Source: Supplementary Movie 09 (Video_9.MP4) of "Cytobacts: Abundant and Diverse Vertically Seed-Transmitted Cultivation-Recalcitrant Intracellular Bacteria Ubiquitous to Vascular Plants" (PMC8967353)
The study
The authors survey about 100 genera of field-grown plants for bacteria associated with living cells, using live bright-field imaging of fresh tissue sections alongside attempts to culture bacteria from the tissue. Pure bacterial cultures were filmed separately for comparison of size, shape and movement.

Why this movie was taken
It is one of the example plants in the survey, Chrysanthemum indicum (stem or petiole; which one is not stated for this file). Tender shoot tissue was surface-sterilised, cut free-hand into sections about 30-50 µm thick, rinsed and mounted in filtered sterile water or dilute safranin (which one is not stated here). There is no fluorescent marker; colours are those of transmitted light. Single panel, 100x oil objective (1000x in total), no scale bar. The printed clock runs from 00:00:00 to 00:00:20, read as 20 s.

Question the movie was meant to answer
Are small particles visible in the plant tissue, where are they relative to the cells, and do they move, and how?

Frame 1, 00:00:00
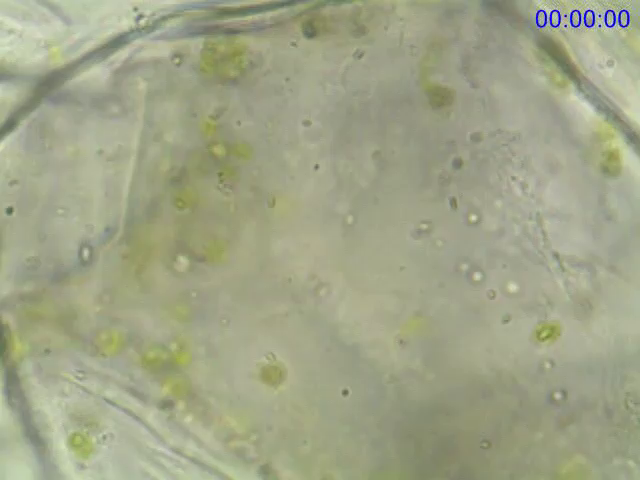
This is parenchyma from a tender chrysanthemum shoot, dominated by one large cell whose thick walls meet its neighbours at the upper and lower corners. In a living cell of this type, a large water-filled vacuole presses a thin layer of cytoplasm against the wall, and actin-myosin streaming carries plastids, mitochondria and oil bodies along that layer and through strands crossing the vacuole.

Here chloroplasts, identifiable by their chlorophyll, lie singly and in loose clusters, some beside the walls and others apparently over the cell's broad face. A granular, thread-like tract on the right could be a cytoplasmic strand or collapsed cytoplasm. Scattered between them are many smaller bodies, some round and refractile, others short and oblong. If the chloroplasts are about 5 µm across, as is typical, these are roughly 1-2 µm, which fits bacteria but also mitochondria, oil droplets or small plastids.

The experiment asks whether such particles move, and how: jiggling in place would suggest Brownian motion, shared directional tracks streaming, and independent runs swimming. One frame cannot show motion, prove that the cell is alive or intact, or settle whether a particle lies inside it or in fluid released by the cut, since the section contains overlapping layers.

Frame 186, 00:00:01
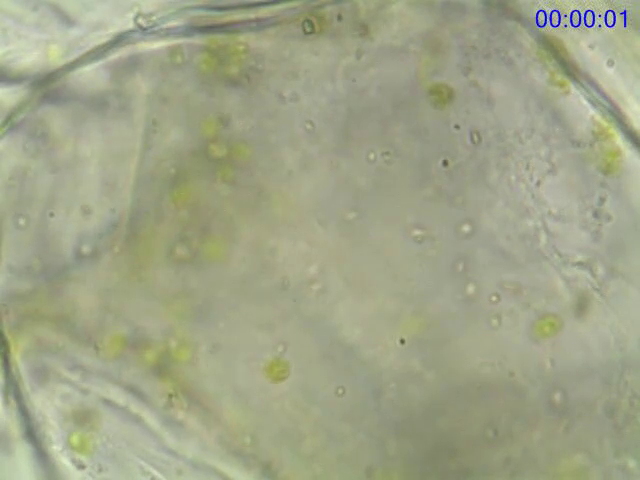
The small bodies are mobile while most chloroplasts hold their places, so the two are probably in different surroundings. In nearly two seconds, several refractile bodies in the group left of the granular tract shift by about 1-2.5 µm, if the chloroplasts are about 5 µm across. Their steps differ in size and direction, and the group's spacing changes. One dark body near the lower centre moves only about 1 µm. These distances are what thermal motion gives a micrometre-sized particle in watery fluid.

At least one short oblong body beside the top of the tract also turns from lying across to nearly upright without leaving its place, as a freely suspended rod or disc would. That fits particles free in vacuolar sap or in fluid released by the cut. The larger chloroplasts should diffuse less, and are probably held in a cortical layer. I see no shared stream along the tract, and no sustained run that would demand swimming.

Bodies that switch between dark and bright, appear or vanish may be changing depth, but focus also shifts here. Motion alone does not separate bacteria from organelles or droplets.

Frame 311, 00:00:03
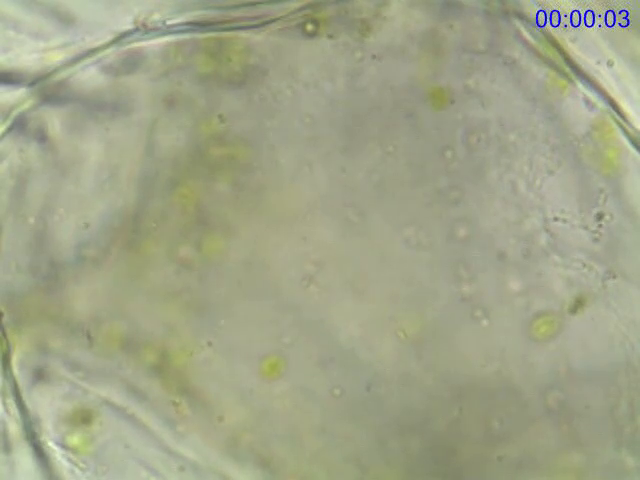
The small bodies keep shifting independently, which still favours thermal motion in watery fluid over streaming or swimming. Beside the granular tract, most traceable bodies move less than 2 µm and one about 3.5 µm, if the chloroplasts are 5 µm across. That is plausible for micrometre-sized particles diffusing for a little over a second, although I cannot match every body. Another refractile body, low in the cell, barely moves, so it may be confined or attached.

The clustered chloroplasts keep their arrangement, but the solitary ones shift slightly against the wall, by up to about 1 µm. Free diffusion could do that too, so my earlier suggestion that chloroplasts are held in a cortical layer is less secure for these.

The focal plane moves, blurring many chloroplasts while part of the granular tract sharpens, so they probably lie at different depths. The dark body at lower centre fades in place, so its disappearance is not evidence of swimming. The tract shows no shared transport.

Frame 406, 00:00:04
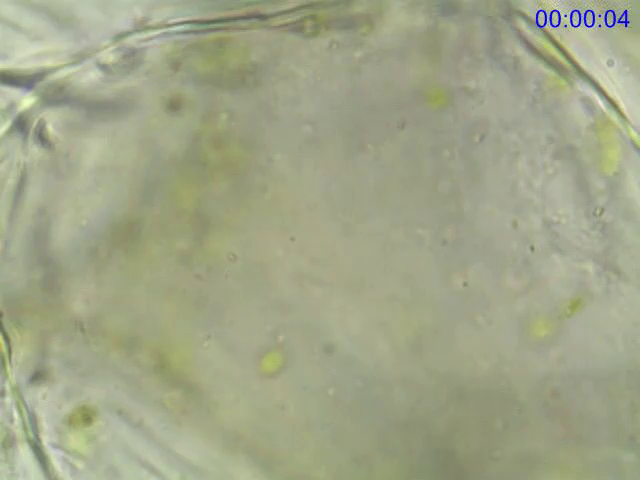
The loose bodies thin out as focus leaves the first layer, but a few remain at other depths, so they are not confined to the thin cytoplasm against one wall. The chloroplast clusters and much of the granular tract blur, while a small, different set of round and oblong bodies sharpens across the cell's broad middle. Particles suspended in vacuolar sap or in fluid from the cut would give this pattern, although overlapping cell layers could too. Because focus selects different bodies, I cannot trace most of them, and see no stream or sustained swimming run.

The solitary chloroplast low in the cell changes from a nearly round to a slanted oval outline and shifts by about 1 µm. Chloroplasts are typically lens-shaped, so it has probably tilted, which suggests a loose hold, though defocus may contribute. The dark body beside its neighbour near the tract now looks greener and oval, so it is probably a chloroplast too.

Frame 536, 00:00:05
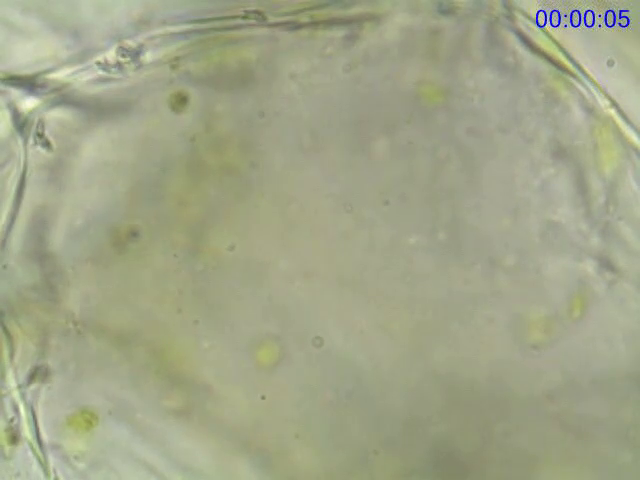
The fluid in the broad middle of the cell may be drifting slowly, as well as letting its particles jiggle. The solitary chloroplast low in the cell and the round body beside it both move toward the upper left corner in small, gradual steps, the chloroplast by about 1.5 µm and the smaller body by about 3 µm, if chloroplasts are 5 µm across. A small refractile body left of centre also moves upward by nearly 2 µm. Chloroplasts near the right and left margins do not share this displacement, so stage drift alone is unlikely. Slow flow through a cut cell could explain it, but so could chance diffusion; nothing moves fast or far enough to require swimming or streaming.

The chloroplast's outline becomes rounder as it blurs, so it has either rocked back or the earlier tilt was partly defocus. Near the upper left corner, another chloroplast sharpens and a granular clump at the wall stays put as focus reaches them, while the right-hand tract blurs. The clump is probably attached; its granules could be cell residue or bacteria.

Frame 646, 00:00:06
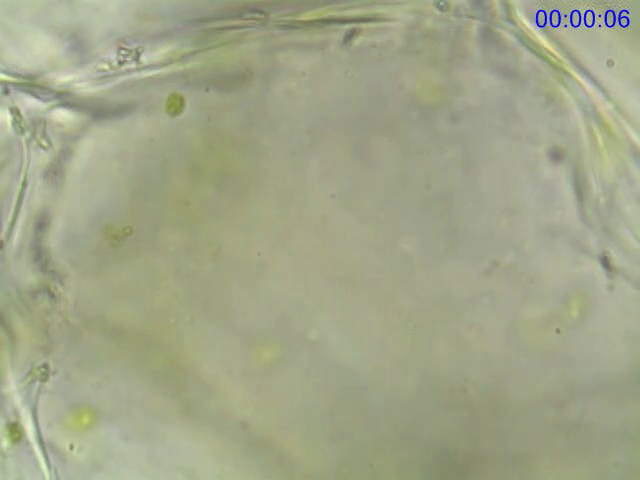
The drift across the cell's broad middle is now less coherent: the solitary chloroplast low in the cell keeps its place, while the small round body beside it goes on toward the upper left by about 1.5 µm, if chloroplasts are 5 µm across. Near the left side, one chloroplast, a pale body and the small refractile body beside it each edge leftward by about 1-1.5 µm while the wall stays still. A small body left of centre takes a quicker leftward step of about 2 µm and then lingers, an irregular path that doesn't require swimming. Slow local flow could link these leftward shifts, but their unequal sizes also fit chance diffusion.

The paired refractile body turns from dark to a pale ring without leaving its partner, so focus, not movement, explains its change. It could be a droplet, small organelle or bacterium. The upper-left chloroplast sharpens into a grainy oval, consistent with grana.

The wall clump remains fixed and now looks angular, so crystals or dried residue seem likelier than bacteria, whose outlines are usually rounded. More granular material comes into focus along the left margin, probably cytoplasm or its remains, with no visible streaming.

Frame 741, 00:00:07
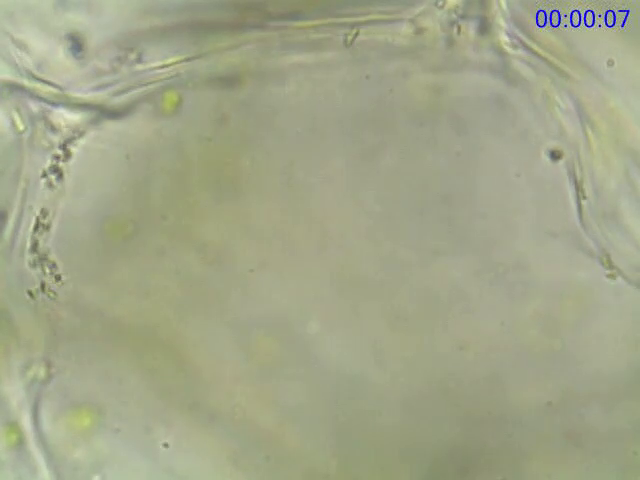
The tissue holds two kinds of small body: loose ones in the fluid, and a dense set that stays fixed along the left edge of the large cell. As focus descends or rises to that edge, the blurred material there resolves into discrete granules in two main clumps, each granule roughly 1 µm across if chloroplasts are 5 µm. The clumps keep their outline and spacing throughout, with no visible jiggling or flow, so their granules are probably attached or embedded.

They lie in a narrow band near the cell junction, which could be marginal cytoplasm, the wall surface or an intercellular space. My earlier reading of cytoplasm or its remains is therefore only one option; clustered organelles, deposits or attached bacteria also fit, and stillness cannot separate them.

In the cell's broad middle, sparse dark specks appear and vanish, too briefly for me to track most. One low in the cell lingers within about 1-2 µm, consistent with thermal motion rather than swimming. The upper-left chloroplast brightens through focus, not physiology.

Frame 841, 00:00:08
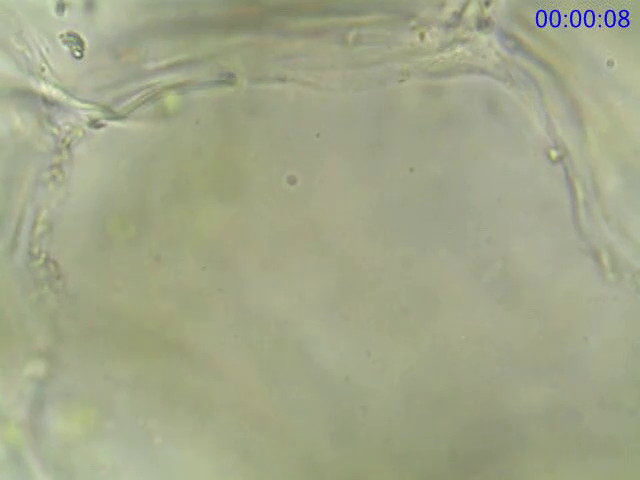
The granules along the cell's left edge still look attached or embedded. They switch from dark to bright-centred in near unison while their chains keep the same shape and spacing, as refractile bodies do when focus passes through them. Starch grains, oil droplets, crystals and bacteria could all do this, so the switch does not identify them. The round body on the right wall does the same without leaving its place, so it too is probably stuck there.

The upper-left chloroplast fades without moving, while a different wall contour sharpens beside it. In the broad middle, loose particles remain sparse. One speck toward the left stays within about 1 µm for roughly half a second, and another near the centre broadens into a grey disc with little displacement. Both fit slow thermal wandering plus defocus. I see no streaming or swimming run.

Above the upper wall, a dark body resolves into a grainy cluster about 7 µm long, possibly a damaged plastid or aggregated residue.

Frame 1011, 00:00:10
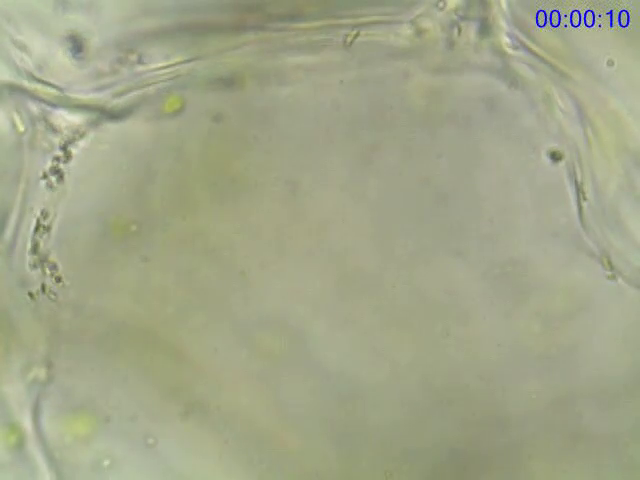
The cell's left margin still holds its granules fixed, through a loss and return of focus lasting about two seconds. Both clumps blur, then come back in the same place with the same gap between them, now resolved into round to short oblong grains. Free micrometre-sized bodies would normally have rearranged by then, so the grains are probably stuck to a surface or set in stiff residue. Their identity remains open. The body on the right wall also stays put while turning from bright to dark.

In the broad middle, a central particle passes from grey disc to dark point to bright-centred ring, then back to a dark point as focus reverses, all within about 1.5 µm, so it is one particle seen at changing focus. A speck toward the left lingers within 1-2 µm for about a second. Both fit weak thermal wandering or restraint, not swimming or streaming.

At a different depth, the upper wall appears to end in a small curl. This may be a cut or folded edge, which would support an opened cell, but a fold in an overlapping layer could look the same. The upper-left chloroplast reappears beside that wall essentially unmoved.

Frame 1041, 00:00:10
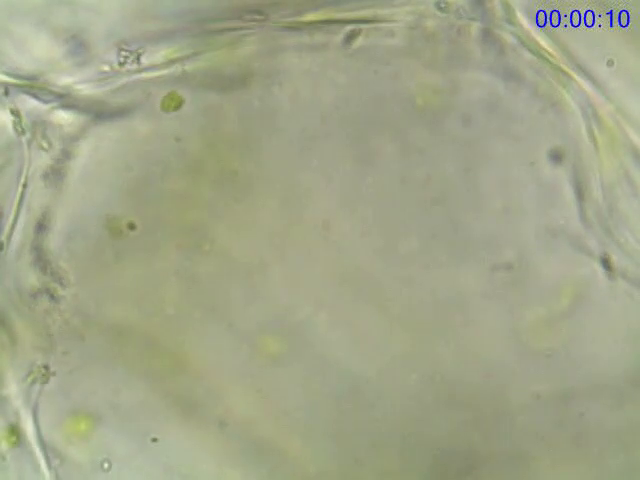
The particles show no net transport in this fraction of a second; most changes come from focus moving through the section. The small body beside the left chloroplast turns from a bright point to a dark dot while staying within about 0.5 µm, if chloroplasts are 5 µm across. A free body lower in the cell changes likewise and moves by a similar amount. Steps this small fit thermal motion, but the interval is too short to tell loose from weakly held particles.

The granules on the left margin blur together in place, while the angular clump at the upper wall and a granular cluster at the lower left junction sharpen, so these deposits lie at different depths. A faint bar, about 4 µm long, also sharpens right of centre and stays put: a rod-shaped bacterium, a crystal or a scrap of residue could look like this, but it is not swimming. The upper-left chloroplast regains its grainy texture, suggesting its internal structure is at least partly preserved.

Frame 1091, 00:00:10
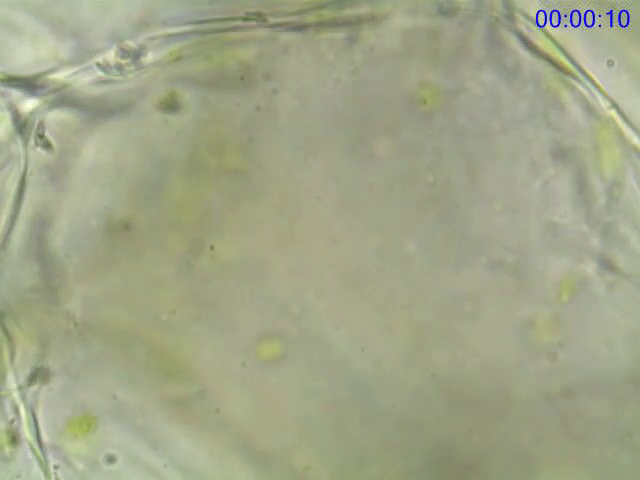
The cell's loose particles now appear at a second depth, while its larger bodies remain in place. As focus moves, new dark specks come into view across the broad middle and below the upper wall, mostly too briefly to track. One left of centre sharpens with little displacement, so its arrival is a focus effect, not a swim into view. Near the lower left wall, a round body turns from bright-centred to dark while shifting by about 1 µm, which thermal motion could explain.

The body beside the left chloroplast fades together with its partner at unchanged spacing, so both are probably held on or near the same surface. The faint bar right of centre also fades in place, further weakening the case for a swimming rod. The lower-central chloroplast sharpens essentially unmoved, again arguing against general flow.

In the upper left corner, an elongated body resolves into an irregular, fixed shape about 5 µm long, probably a deposit or damaged plastid. On the right, granular material re-emerges without visible streaming.

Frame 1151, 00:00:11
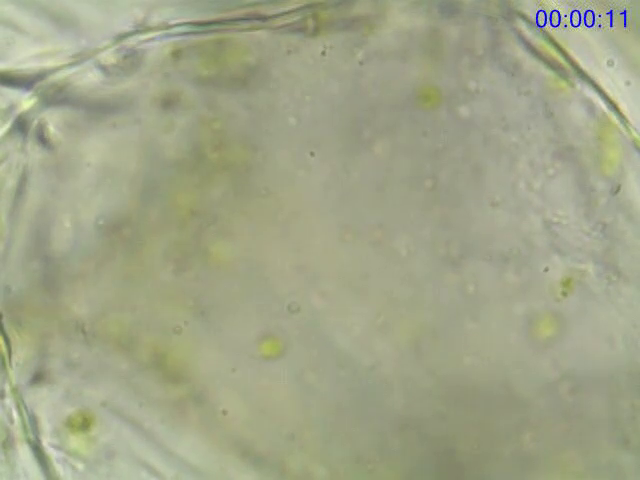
The small bodies still divide into held and loose ones, and this interval gives one loose particle a clearer track. A dark speck low in the cell drifts toward the right wall in small steps, by about 1.5 µm in under a second if chloroplasts are 5 µm across, while the nearby lower-central chloroplast moves less than 0.5 µm. That is within the range of thermal motion, though slow local flow could contribute; it is too slow and short to indicate swimming.

Other bodies appear to be held. A granule touching a small chloroplast near the right wall turns from bright to dark without leaving it, so it is probably attached, or part of the plastid, such as a starch grain. A pale ring near the centre sharpens in place.

As focus leaves the upper-left chloroplast and wall clumps, the right-hand tract resolves into fine, bright granules with no shared movement. It could be inactive or collapsed cytoplasm, but very slow streaming could be missed here.

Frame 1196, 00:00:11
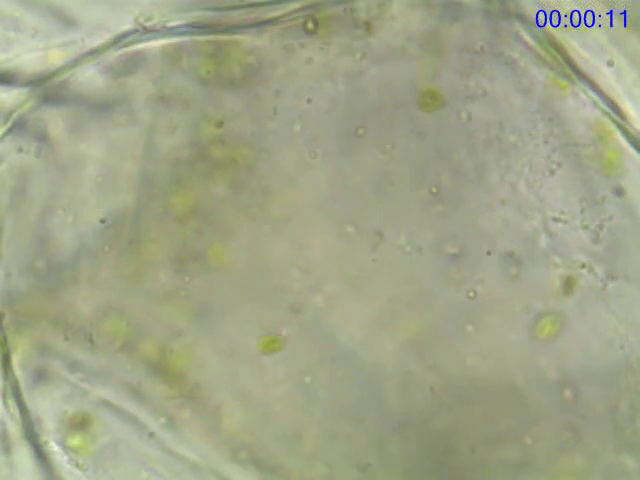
The cell's loose bodies lie mainly in layers that come into focus together, rather than arriving from elsewhere. As focus moves, round refractile bodies appear across the broad middle while travelling little. One dark speck left of centre becomes a pale ring almost in place, and another, left of the tract, stays within about 1 µm if chloroplasts are 5 µm across. Both fit weak thermal wandering or restraint; no body makes a swimming run. Toward the left, a further body turns from bright to dark without shifting, so it is probably held.

The right-hand tract resolves into short oblong grains and bead-like chains, with no shared movement. Bacteria, organelle remnants or coagulated cytoplasm could look like this.

The lower-central chloroplast again takes a slanted oval outline, now while sharp, which strengthens the case for real tilting, though different focal levels may contribute. On the left, a faint straight edge sharpens, probably an overlapping wall or fold, so some bodies there may belong to another cell.

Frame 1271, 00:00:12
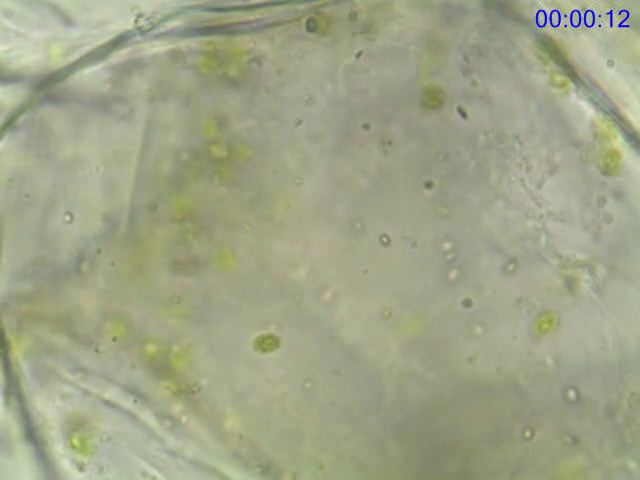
Loose oblong bodies are again in view in the cell's fluid, and one gives the clearest rod shape so far, a candidate for a bacterium. This dark rod beside the upper-right chloroplast, about 2-3 µm long if chloroplasts are 5 µm across, sharpens into view, shifts leftward by about 2 µm and changes its slant back and forth. A crystal splinter or elongated organelle could do the same, and this turning in place fits thermal rotation better than a swimming run. A second dark oblong, nearer the upper wall, appears too late to track. Another, left of the chloroplast, goes from oblong to round almost in place, so some "round" bodies may be short rods seen end-on.

The ring left of the lower-right chloroplast darkens while moving down by nearly 2 µm in uneven steps. The lower-central chloroplast edges under 1 µm leftward, as slow diffusion would allow. The granular tract sharpens without visible streaming.

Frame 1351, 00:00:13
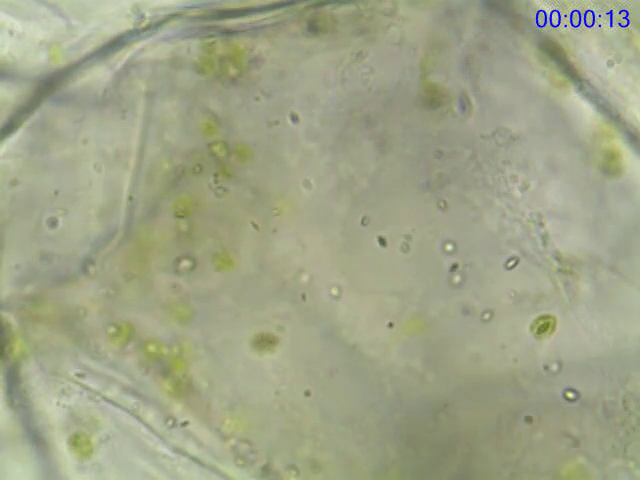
More of the cell's small bodies now look like short rods tumbling in place, which strengthens the earlier idea that some round ones are rods seen end-on. A central ring becomes a slanted oblong within about 0.5 µm, and a body left of the granular tract changes from upright to slanted, both about 2 µm long if chloroplasts are 5 µm across. Thermal rotation fits this better than swimming; bacteria remain plausible, but crystals or elongated organelles do too. The dark rod beside the upper-right chloroplast blurs within 1-2 µm.

Near the left edge, a loose body drifts about 3 µm leftward in under a second while a neighbouring speck barely moves. Shared flow is therefore unlikely, but chance diffusion or weak self-propulsion is possible.

The straight edge beside it now continues into an angled corner, so an overlapping cell wall is likelier than a fold. The lower-right chloroplast sharpens around a refractile inclusion, possibly starch.

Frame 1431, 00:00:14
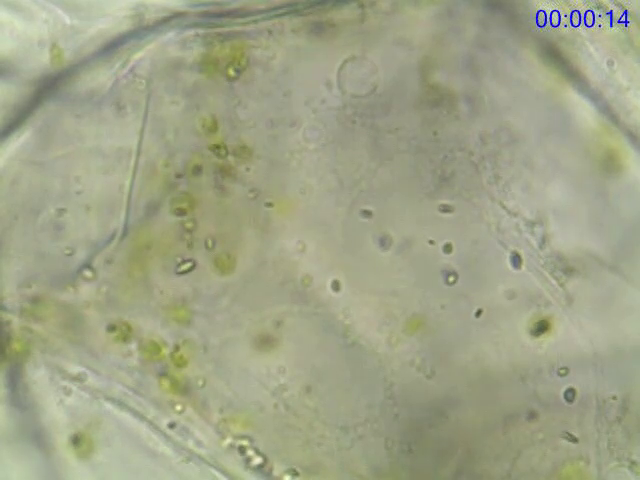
Several loose bodies turn in place, and the best-resolved one is probably lens-shaped rather than a rod. Beside a left-hand chloroplast, a nearly round refractile body about as wide as its final length narrows to a pointed spindle about 4 µm long, if chloroplasts are 5 µm across. It then tilts steadily by a few tens of degrees, staying within about 1 µm. A lens rolling from face to edge fits this, though focus contributes. That qualifies my earlier reading: some round bodies may be discs seen face-on, not rods seen end-on.

Starch grains or small plastids now seem as plausible as bacteria, because several chloroplasts also carry refractile granules at their edges, perhaps starch. Some free bodies may be grains released from damaged plastids.

On the right, smaller oblong bodies turn without swimming away, as thermal rotation would allow. A thin-rimmed circle about 8-9 µm across, possibly a membrane vesicle, comes into focus in place near the upper wall.

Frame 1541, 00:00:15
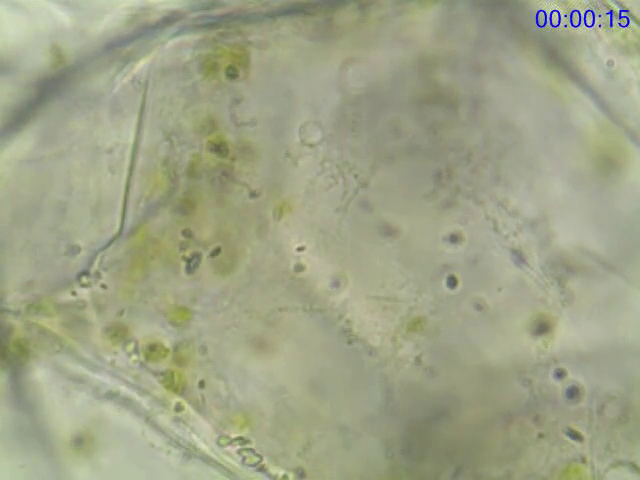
The loose bodies keep turning and jiggling within small regions of fluid, and the lens-like body on the left gives the strongest support yet for rolling. It swings more upright, broadens into an oval over about half a second, then narrows again, travelling only 1-2 µm if chloroplasts are 5 µm across. A tiny granule stays beside it, perhaps attached. A flattened starch grain or small plastid would explain the shape at least as well as a bacterium, though focus also alters its outline.

On the right, one dark body shifts about 2 µm while its neighbour moves about 1 µm or less, so they share no clear stream. The slanted rod near the lower right, about 3.5 µm long, steepens by roughly 20 degrees and swings back while its centre stays within about 1 µm, so it is probably tethered or slowly rotating; neither it nor the dark bodies make a swimming run.

The granules on the lower left wall turn into outlined, linked grains in place, so they are probably stuck. A second thin-rimmed circle, about 5 µm across, sharpens beside fine beaded threads, perhaps vesicles and remnants of disrupted cytoplasm.

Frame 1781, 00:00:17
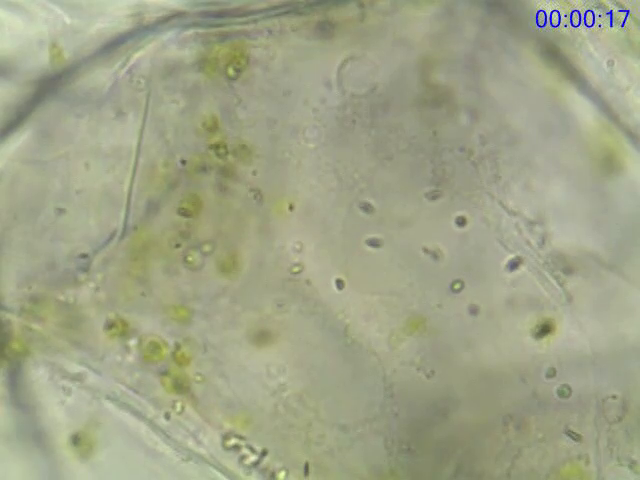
The loose bodies stay suspended in the fluid without being carried off. Focus leaves one layer, returns, then passes to another, where at least three blurred bodies sharpen into short ovals in the cell's middle. Two bodies lie within about 1 µm of their earlier places, while two others have moved nearly 4 µm, one toward the lower left and one upward, if chloroplasts are 5 µm across. Over a little more than two seconds, such unequal displacements in different directions fit thermal motion, not streaming or a swimming run.

A lower-right pair shifts leftward together by about 1.5 µm, so the two may be weakly linked or share a local current. The rod below them rocks, then regains its slant in place. Its straight, parallel sides make a crystal splinter plausible, though a tethered bacterium could also pivot. The lens-like body on the left becomes a bright ring in place, from rolling, focus or both.

The straight edge broadens and forks at its lower end, strengthening the case for an overlapping wall at a cell junction, so the leftmost bodies may not be inside the large cell.

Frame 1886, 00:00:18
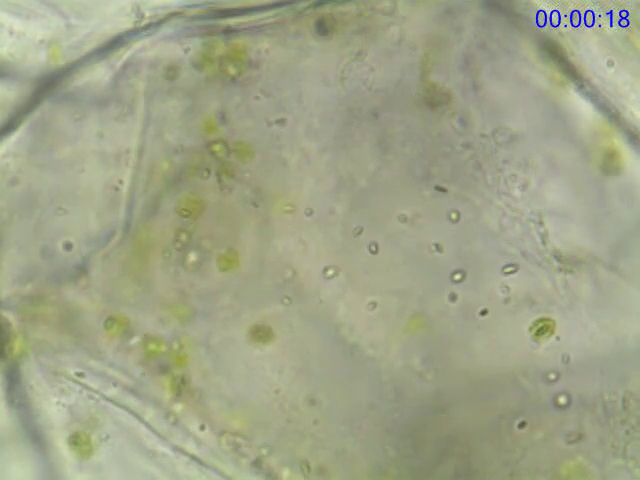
The loose bodies remain freely suspended, and most move as diffusing particles would. Left of the granular tract, one oval turns through nearly a right angle while staying within about 1 µm, if chloroplasts are 5 µm across. Most neighbours shift 1-3 µm in different directions over roughly a second, so there is still no shared stream. One small oblong is an exception: it moves 4-5 µm toward the bottom of the cell, mostly late and without reversing. That is rather far for simple diffusion, so weak swimming or a local current is possible, but one track cannot decide.

The slanted rod at lower right blurs in place, keeping it among the held bodies.

The lower-right chloroplast now shows elongated, refractile inclusions within its rim, probably starch grains. Their size and outline resemble some loose ovals, which strengthens released starch as an alternative to bacteria. Beyond the overlapping wall, a dark oblong pales without shifting, so it is probably held.

